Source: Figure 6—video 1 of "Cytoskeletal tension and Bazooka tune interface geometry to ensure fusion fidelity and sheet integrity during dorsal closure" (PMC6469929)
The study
In living Drosophila embryos, the authors film the two flanks of the epidermis as they meet and fuse at the dorsal midline, and test what cytoskeletal tension and the polarity protein Bazooka (Par3) do in this.

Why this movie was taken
It is one of the Bazooka perturbations. GFP-tagged full-length Bazooka is overexpressed with engrailed-Gal4 (enGal4/UAS Baz GFP), so only the posterior compartment of each segment (a 'stripe') is labelled; the unlabelled epidermis between stripes is the interstripe. The signal is Bazooka-GFP, shown in a false-colour intensity scale (dark blue low, yellow-white high). Dorsal view, anterior normally to the left; confocal projections. The file starts with part A, several central stripes of both flanks, and ends with part B, one pair of opposite stripes; the B clock is probably separate. Yellow arrowheads in A point to places of interest at the midline; white arrows in B mark the anterior and posterior ends of the stripe in each flank. Clock in minutes; methods give one to four frames per minute. Scale bar 20 µm.

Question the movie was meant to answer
Where is Bazooka-GFP in the stripe cells over time, and how do the cells, their contacts and the stripe edges behave as opposite stripes meet?

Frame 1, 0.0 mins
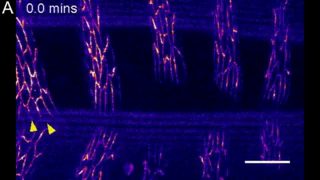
Dorsal closure seals a gap on the embryo's back: two epidermal flanks advance over the amnioserosa, which is unlabelled here, and fuse at the midline. In other work, amnioserosa contraction and an actomyosin cable along each leading edge drive the advance. Filopodia and lamellipodia then match opposite segments, and zippering proceeds from both ends of the opening. Bazooka (Par3) normally sits at apical junctions between epidermal cells and is depleted from the free leading edge. The experiment asks whether excess Bazooka in the posterior-compartment stripes changes their junctions, front edges or fusion, with the unlabelled interstripes as neighbours.

Closure is well advanced but incomplete. Opposite stripes face each other across a gap that is widest, roughly 25–30 µm, at the middle pair and narrows toward both ends, as expected for an eye-shaped opening being zippered. Bazooka-GFP concentrates along cell–cell contacts, many running dorsoventrally, so the cells are stretched toward the midline. These lines end at the free fronts without a continuous bright border across them, consistent with little Bazooka on the free edge. The most anterior pair, marked by arrowheads, is furthest along and probably already touching: a very faint transverse contact can just be made out at its midline, although background there makes this uncertain. Its cells also form a more polygonal network. Without a control, none of this can yet be attributed to overexpression.

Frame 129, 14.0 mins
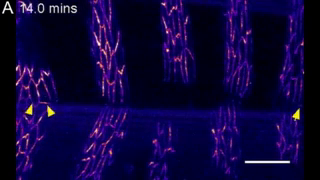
The flanks keep zippering, and the most anterior stripe pair strengthens a seam it had already begun. A faint Bazooka-GFP contact runs across its midline by 1–2 min and brightens unevenly; by 9–11 min it forms a distinct, nearly straight contact at the posterior arrowhead. This fits gradual recruitment of Bazooka to a junction between cells of opposite flanks, which first meet front to front, although a projection cannot show that the junction is mature. The abrupt loss of this stripe's lateral part by 1 min is too sudden for protein turnover and probably reflects a change in the imaged depth.

At the other end, a small Bazooka spot appears at the midline of the posterior pair near 14 min, so that pair is starting to meet too. The second and fourth pairs close to within a few micrometres, while the middle gap shrinks from nearly 30 to about 18 µm, roughly 0.8 µm/min for both flanks combined. Their front cells stay elongated, with Bazooka on lateral contacts but no continuous line across the free fronts. Bazooka therefore appears at the front mainly where partners meet, so excess protein has not visibly blocked closure so far.

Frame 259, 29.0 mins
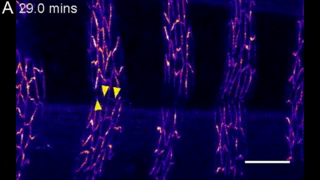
Zippering reaches the second and posterior pairs as the remaining gap shortens. The posterior pair joins first: after its first midline spots, a bright spot forms at the stripe's anterior corner from about 18 min and persists to 29 min, and by about 22 min Bazooka-GFP runs across its midline. In the second pair, faint short contacts begin to bridge the midline from about 24 min, dimmer than the older lateral junctions. Bazooka is probably just accumulating there as adhesions form, although low signal could also reflect depth.

The oldest seam, in the anterior pair, changes shape. Its straight contact becomes much brighter and tilts by some 20–35°, turning a flat front-to-front contact into an oblique step. This fits opposing cells beginning to interlock.

The middle gap shrinks from about 18 to 5 µm, an average near 0.85 µm/min, so closure has not stalled. A small Bazooka spot appears within it from about 26 min, in line with a lateral contact of one flank, but no seam forms. In the fourth pair, front cells of one flank slant anteriorly while their partner stripe shifts posteriorly, reducing their offset. This fits segment matching, probably by protrusions that this marker does not show. Excess Bazooka still gives no continuous line along the unmatched fronts.

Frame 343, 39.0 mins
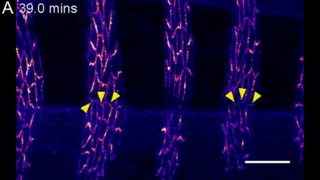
The flanks convert matched fronts into shared seams, and Bazooka-GFP joins those seams step by step. In the second pair, the faint midline contacts strengthen into a nearly continuous chain by 34–39 min, still dimmer than older lateral junctions. This supports gradual accumulation as adhesions mature. The chain also changes shape: a fairly straight segment bows into arcs that cap individual cells, as the anterior seam had tilted earlier, so this pair too appears to pass from front-to-front contact toward interlocking. In the fourth pair, Bazooka first marks the posterior corner (30.5–34 min), then spans the front in short segments by 37 min, as expected if zippering arrives from the posterior. The slanted front cells there straighten and the two stripes line up better, suggesting relaxation of the shear between flanks once they are joined.

The middle pair keeps a dim strip of about 4–5 µm with no transverse Bazooka line, so the earlier steady narrowing is no longer evident. The faint spot inside the strip persists and brightens, in line with a lateral contact. It may be the dimly imaged tip of that contact, so the fronts could be closer than they look or lie deeper. The anterior stripe's lateral part reappears, supporting the earlier imaging-depth explanation.

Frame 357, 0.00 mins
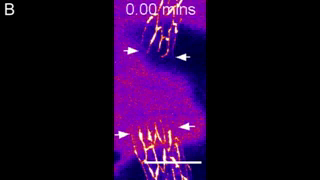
Part A ends with the middle pair's midline still not visibly bridged. Part B then restarts the clock on one pair of opposite stripes at an earlier stage, so the reopened gap is not a reversal.

These flanks have not met. Their fronts lie about 23 µm apart where the leading cells are closest and nearly 29 µm at the anterior ends (taking the bar as 20 µm), presumably with amnioserosa between them. Bazooka-GFP again fills the lateral contacts of elongated front cells, and in one flank these contacts end like comb teeth with no continuous line joining their tips. That repeats the free-edge depletion seen in A. One hooked segment near the opposite front is probably a junction between neighbours rather than edge signal.

The marked fronts measure about 13 and 18 µm wide. Both lead by 2–3 µm at their posterior ends, possibly because the nearer zipper lies posteriorly. The diffuse glow across the gap is probably yolk or tissue autofluorescence at this display scaling, since engrailed-Gal4 should not drive Bazooka-GFP there.

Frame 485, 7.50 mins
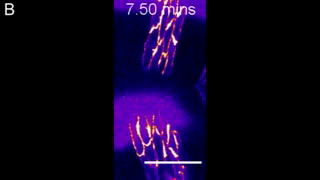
The flanks go on converging but have not met: the gap narrows from about 22 to 15 µm. The sheet nearer its own zipper cannot be identified, yet one flank supplies most of the advance (about 6 µm against 2). Nearly half of that comes as a whole-stripe jump in the first minute, which may include embryo movement. From 1 min on, both flanks contribute similarly and close at about 0.8 µm/min combined, matching part A.

In the faster-moving stripe, front cells advance more than junctions behind them, so the stripe lengthens slightly toward the midline, consistent with tension pulling from the leading edge. Its hooked Bazooka segment straightens into an ordinary lateral contact, supporting the earlier reading. Bazooka-GFP stays on lateral contacts and forms bright arcs behind the opposite front cells, but still draws no continuous line across either free edge.

The diffuse glow shrinks with the gap but also overlaps one front, favouring a deeper source such as yolk.

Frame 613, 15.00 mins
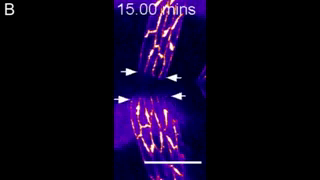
The flanks close to within reach of each other but have not fused: the gap falls from about 15 µm to roughly 10 µm at the stripes' anterior ends and 6 µm at their posterior ends, still about 0.9 µm/min. The tighter posterior end supports a nearer posterior zipper.

The flanks swap roles. The stripe that led before gains only about 1 µm, while its partner supplies some 6 µm. The partner's bright anterior contacts shift about as far as its front, so most of this is the sheet sliding dorsally, although its posterior-edge contacts lag. Its Bazooka-rich arcs flatten into straighter transverse contacts with distinct vertices, probably as pull reshapes these cells.

Both marked fronts have narrowed by about 3 µm since B began, to some 11 and 15 µm, as expected if the actomyosin cable contracts, though the widths remain mismatched. Bazooka-GFP still draws no continuous line along either front. The advancing stripe slides across the glow, again favouring a deeper source.

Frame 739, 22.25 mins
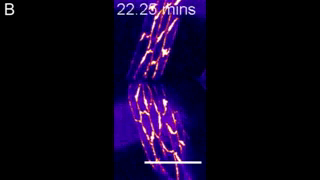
The two flanks finish most of their approach, and the stripes match edge to edge, but Bazooka-GFP does not yet mark a shared seam. Closure surges at first: by 17.25 min the anterior gap drops from about 10 to 4 µm and the posterior one from 6 to 3 µm. It then slows, leaving a dim strip of about 2 µm. The fronts may already touch through protrusions this marker misses.

The earlier width mismatch largely resolves at about 12 µm: the wider front narrows while its partner broadens and slants anteriorly, bringing the corners into register. Probably, filopodial matching and adhesion between like cells pull the fronts together, perhaps as cable tension relaxes in the broadening one. A sliver of the next posterior pair already converges at the midline, supporting a posterior zipper.

The same flank again supplies most of the advance, with its deeper junctions moving about as far as its front. Bazooka stays strong on lateral contacts, so close apposition alone has not produced visible midline recruitment.

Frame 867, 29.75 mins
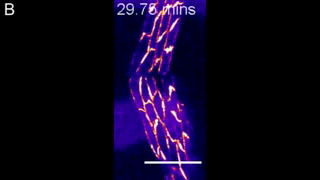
The two flanks now behave as if mechanically joined, although Bazooka-GFP still draws no line across the midline. Only in the last minute does a faint hook curl around the posterior front corner of the less mobile flank. The dim strip thins only from about 2 to 1 µm, yet the meeting line itself moves some 2 µm into that flank. The previously advancing sheet keeps sliding dorsally, its deeper junctions by 3–4 µm, while its partner's front is displaced backward and that partner's deeper junctions stay nearly still. The partner's front cells therefore shorten, and one of its transverse contacts crumples into a brighter zigzag, suggesting compression or loss of pull. Whole-embryo drift alone would not shorten them.

Both fronts also widen, from about 12 to 14–15 µm, with their corners in register. Probably the leading-edge cables relax or disassemble after contact, although this marker does not show actomyosin. A weakly labelled cell joining the posterior edge of the more mobile stripe could contribute: in other work, an anterior-compartment 'mixer' cell switches on Engrailed and enters the posterior compartment during closure [PMC2882433]. Filopodial adhesion may thus couple the fronts before Bazooka accumulates, but a seam outside the imaged depth remains possible.

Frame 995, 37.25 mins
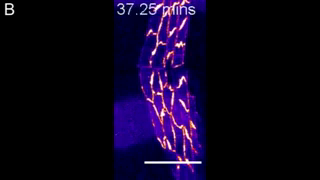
The joined flanks now build a shared seam: Bazooka-GFP finally accumulates at the midline, in patches. The hook at the posterior front corner of the less mobile flank is clear by 30.5 min and lines that front cell by about 33.5 min. A dimmer, straight line spans the anterior half from about then and is distinct by 35.5 min. This order fits a posterior zipper, and the delay after apposition supports contact preceding Bazooka recruitment. Between them lies a dark patch, continuous with a dark front-cell area at the posterior side of the more mobile stripe. A faint lateral contact inside it fades while contacts behind it brighten. This is probably a low-expressing cell, possibly a mixer cell that turned Engrailed on late, or a dip below the imaged depth, so complete fusion there is unproven.

The seam moves about 2.5 µm toward the less mobile flank, but that flank's deeper junctions now move about 1.4 µm the same way. Only about 1 µm is therefore displacement into it; the rest is shared drift, which also carries both stripes posteriorly. Front cells on both sides shorten by roughly 1 µm and the chevron-like bend between stripes opens, suggesting that tension and shear relax after joining.

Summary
Dorsal closure brings the two epidermal flanks together, matches their segments and turns free front edges into shared junctions. In other work, amnioserosa contraction, actomyosin cables and filopodia drive these steps, but none is labelled here.

In part A, the opening closes from both ends. The most anterior stripe pair already has a faint midline Bazooka-GFP contact by 1–2 min, distinct by 9–11 min. The posterior pair shows its first midline spot near 14 min and a line by 22 min, the second pair starts from 24 min and the fourth from 30.5 min. The widest gap narrows from 25–30 to about 5 µm by 29 min, near 0.8 µm/min, but no seam crosses it by 39 min. Older seams tilt or bow from straight to stepped.

In part B, one pair starts 23–29 µm apart, closes at a similar average rate and aligns its corners by 22.25 min. The meeting line then shifts into the less mobile flank while that flank's front cells shorten. Bazooka marks the seam only from about 29–30.5 min, in patches, and it remains incomplete at 37.25 min.

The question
The movie answers this partly. Bazooka-GFP stays on contacts between stripe cells, and free fronts show no continuous line (A 0.0; B 7.50). After opposite cells meet, it appears at the midline gradually, while most lateral contacts remain strong (A 29.0; B 22.25 and 37.25). Seams then change from straight front-to-front contacts toward an interlocking outline (A 29.0 and 39.0). Front cells elongate dorsoventrally before meeting, and those in B shorten after apposition. Stripe edges in B narrow to about 12 µm, match, then widen to 14–15 µm by 29.75 min.

Excess Bazooka did not visibly stop closure or matching. In the study's native Bazooka-GFP movie, midline signal also appears as spots and then a line well after the fronts meet, and seams also become stepped, so neither feature is by itself an effect of overexpression. Without matched measurements, an actomyosin marker or labelled interstripes, subtler effects on tension, edge shape or timing cannot be judged, and the unbridged middle pair leaves completion uncertain.

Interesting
1. Mechanical coupling may precede Bazooka recruitment. In B, the fronts are about 2 µm apart at 22.25 min and shift together by 29.75 min, when midline signal is only beginning at one corner. Confidence is moderate, because imaging depth could hide early junctions. Film Bazooka-GFP with tagged E-cadherin and an actin marker in full z-stacks, and cut the seam by laser at successive times.

2. The seam assembles unevenly: it is bright at one posterior front cell, dim and straight anteriorly, with a dark patch between (B 37.25). This could reflect zipper direction, a weakly expressing cell (perhaps a mixer cell that switched on Engrailed late [PMC2882433]) or a depth dip. Confidence is low for one pair. Follow endogenously tagged Bazooka with an Engrailed reporter and a membrane marker across many pairs.

3. The flanks contribute unequally and trade the lead (B 0–15 min), then one pushes the meeting line into the other (B 22–30 min); later movement is mostly shared drift. Unequal pull or resistance could explain this. Confidence is low to moderate. Track interstripe and amnioserosa landmarks, and compare recoil after laser cuts in both flanks.

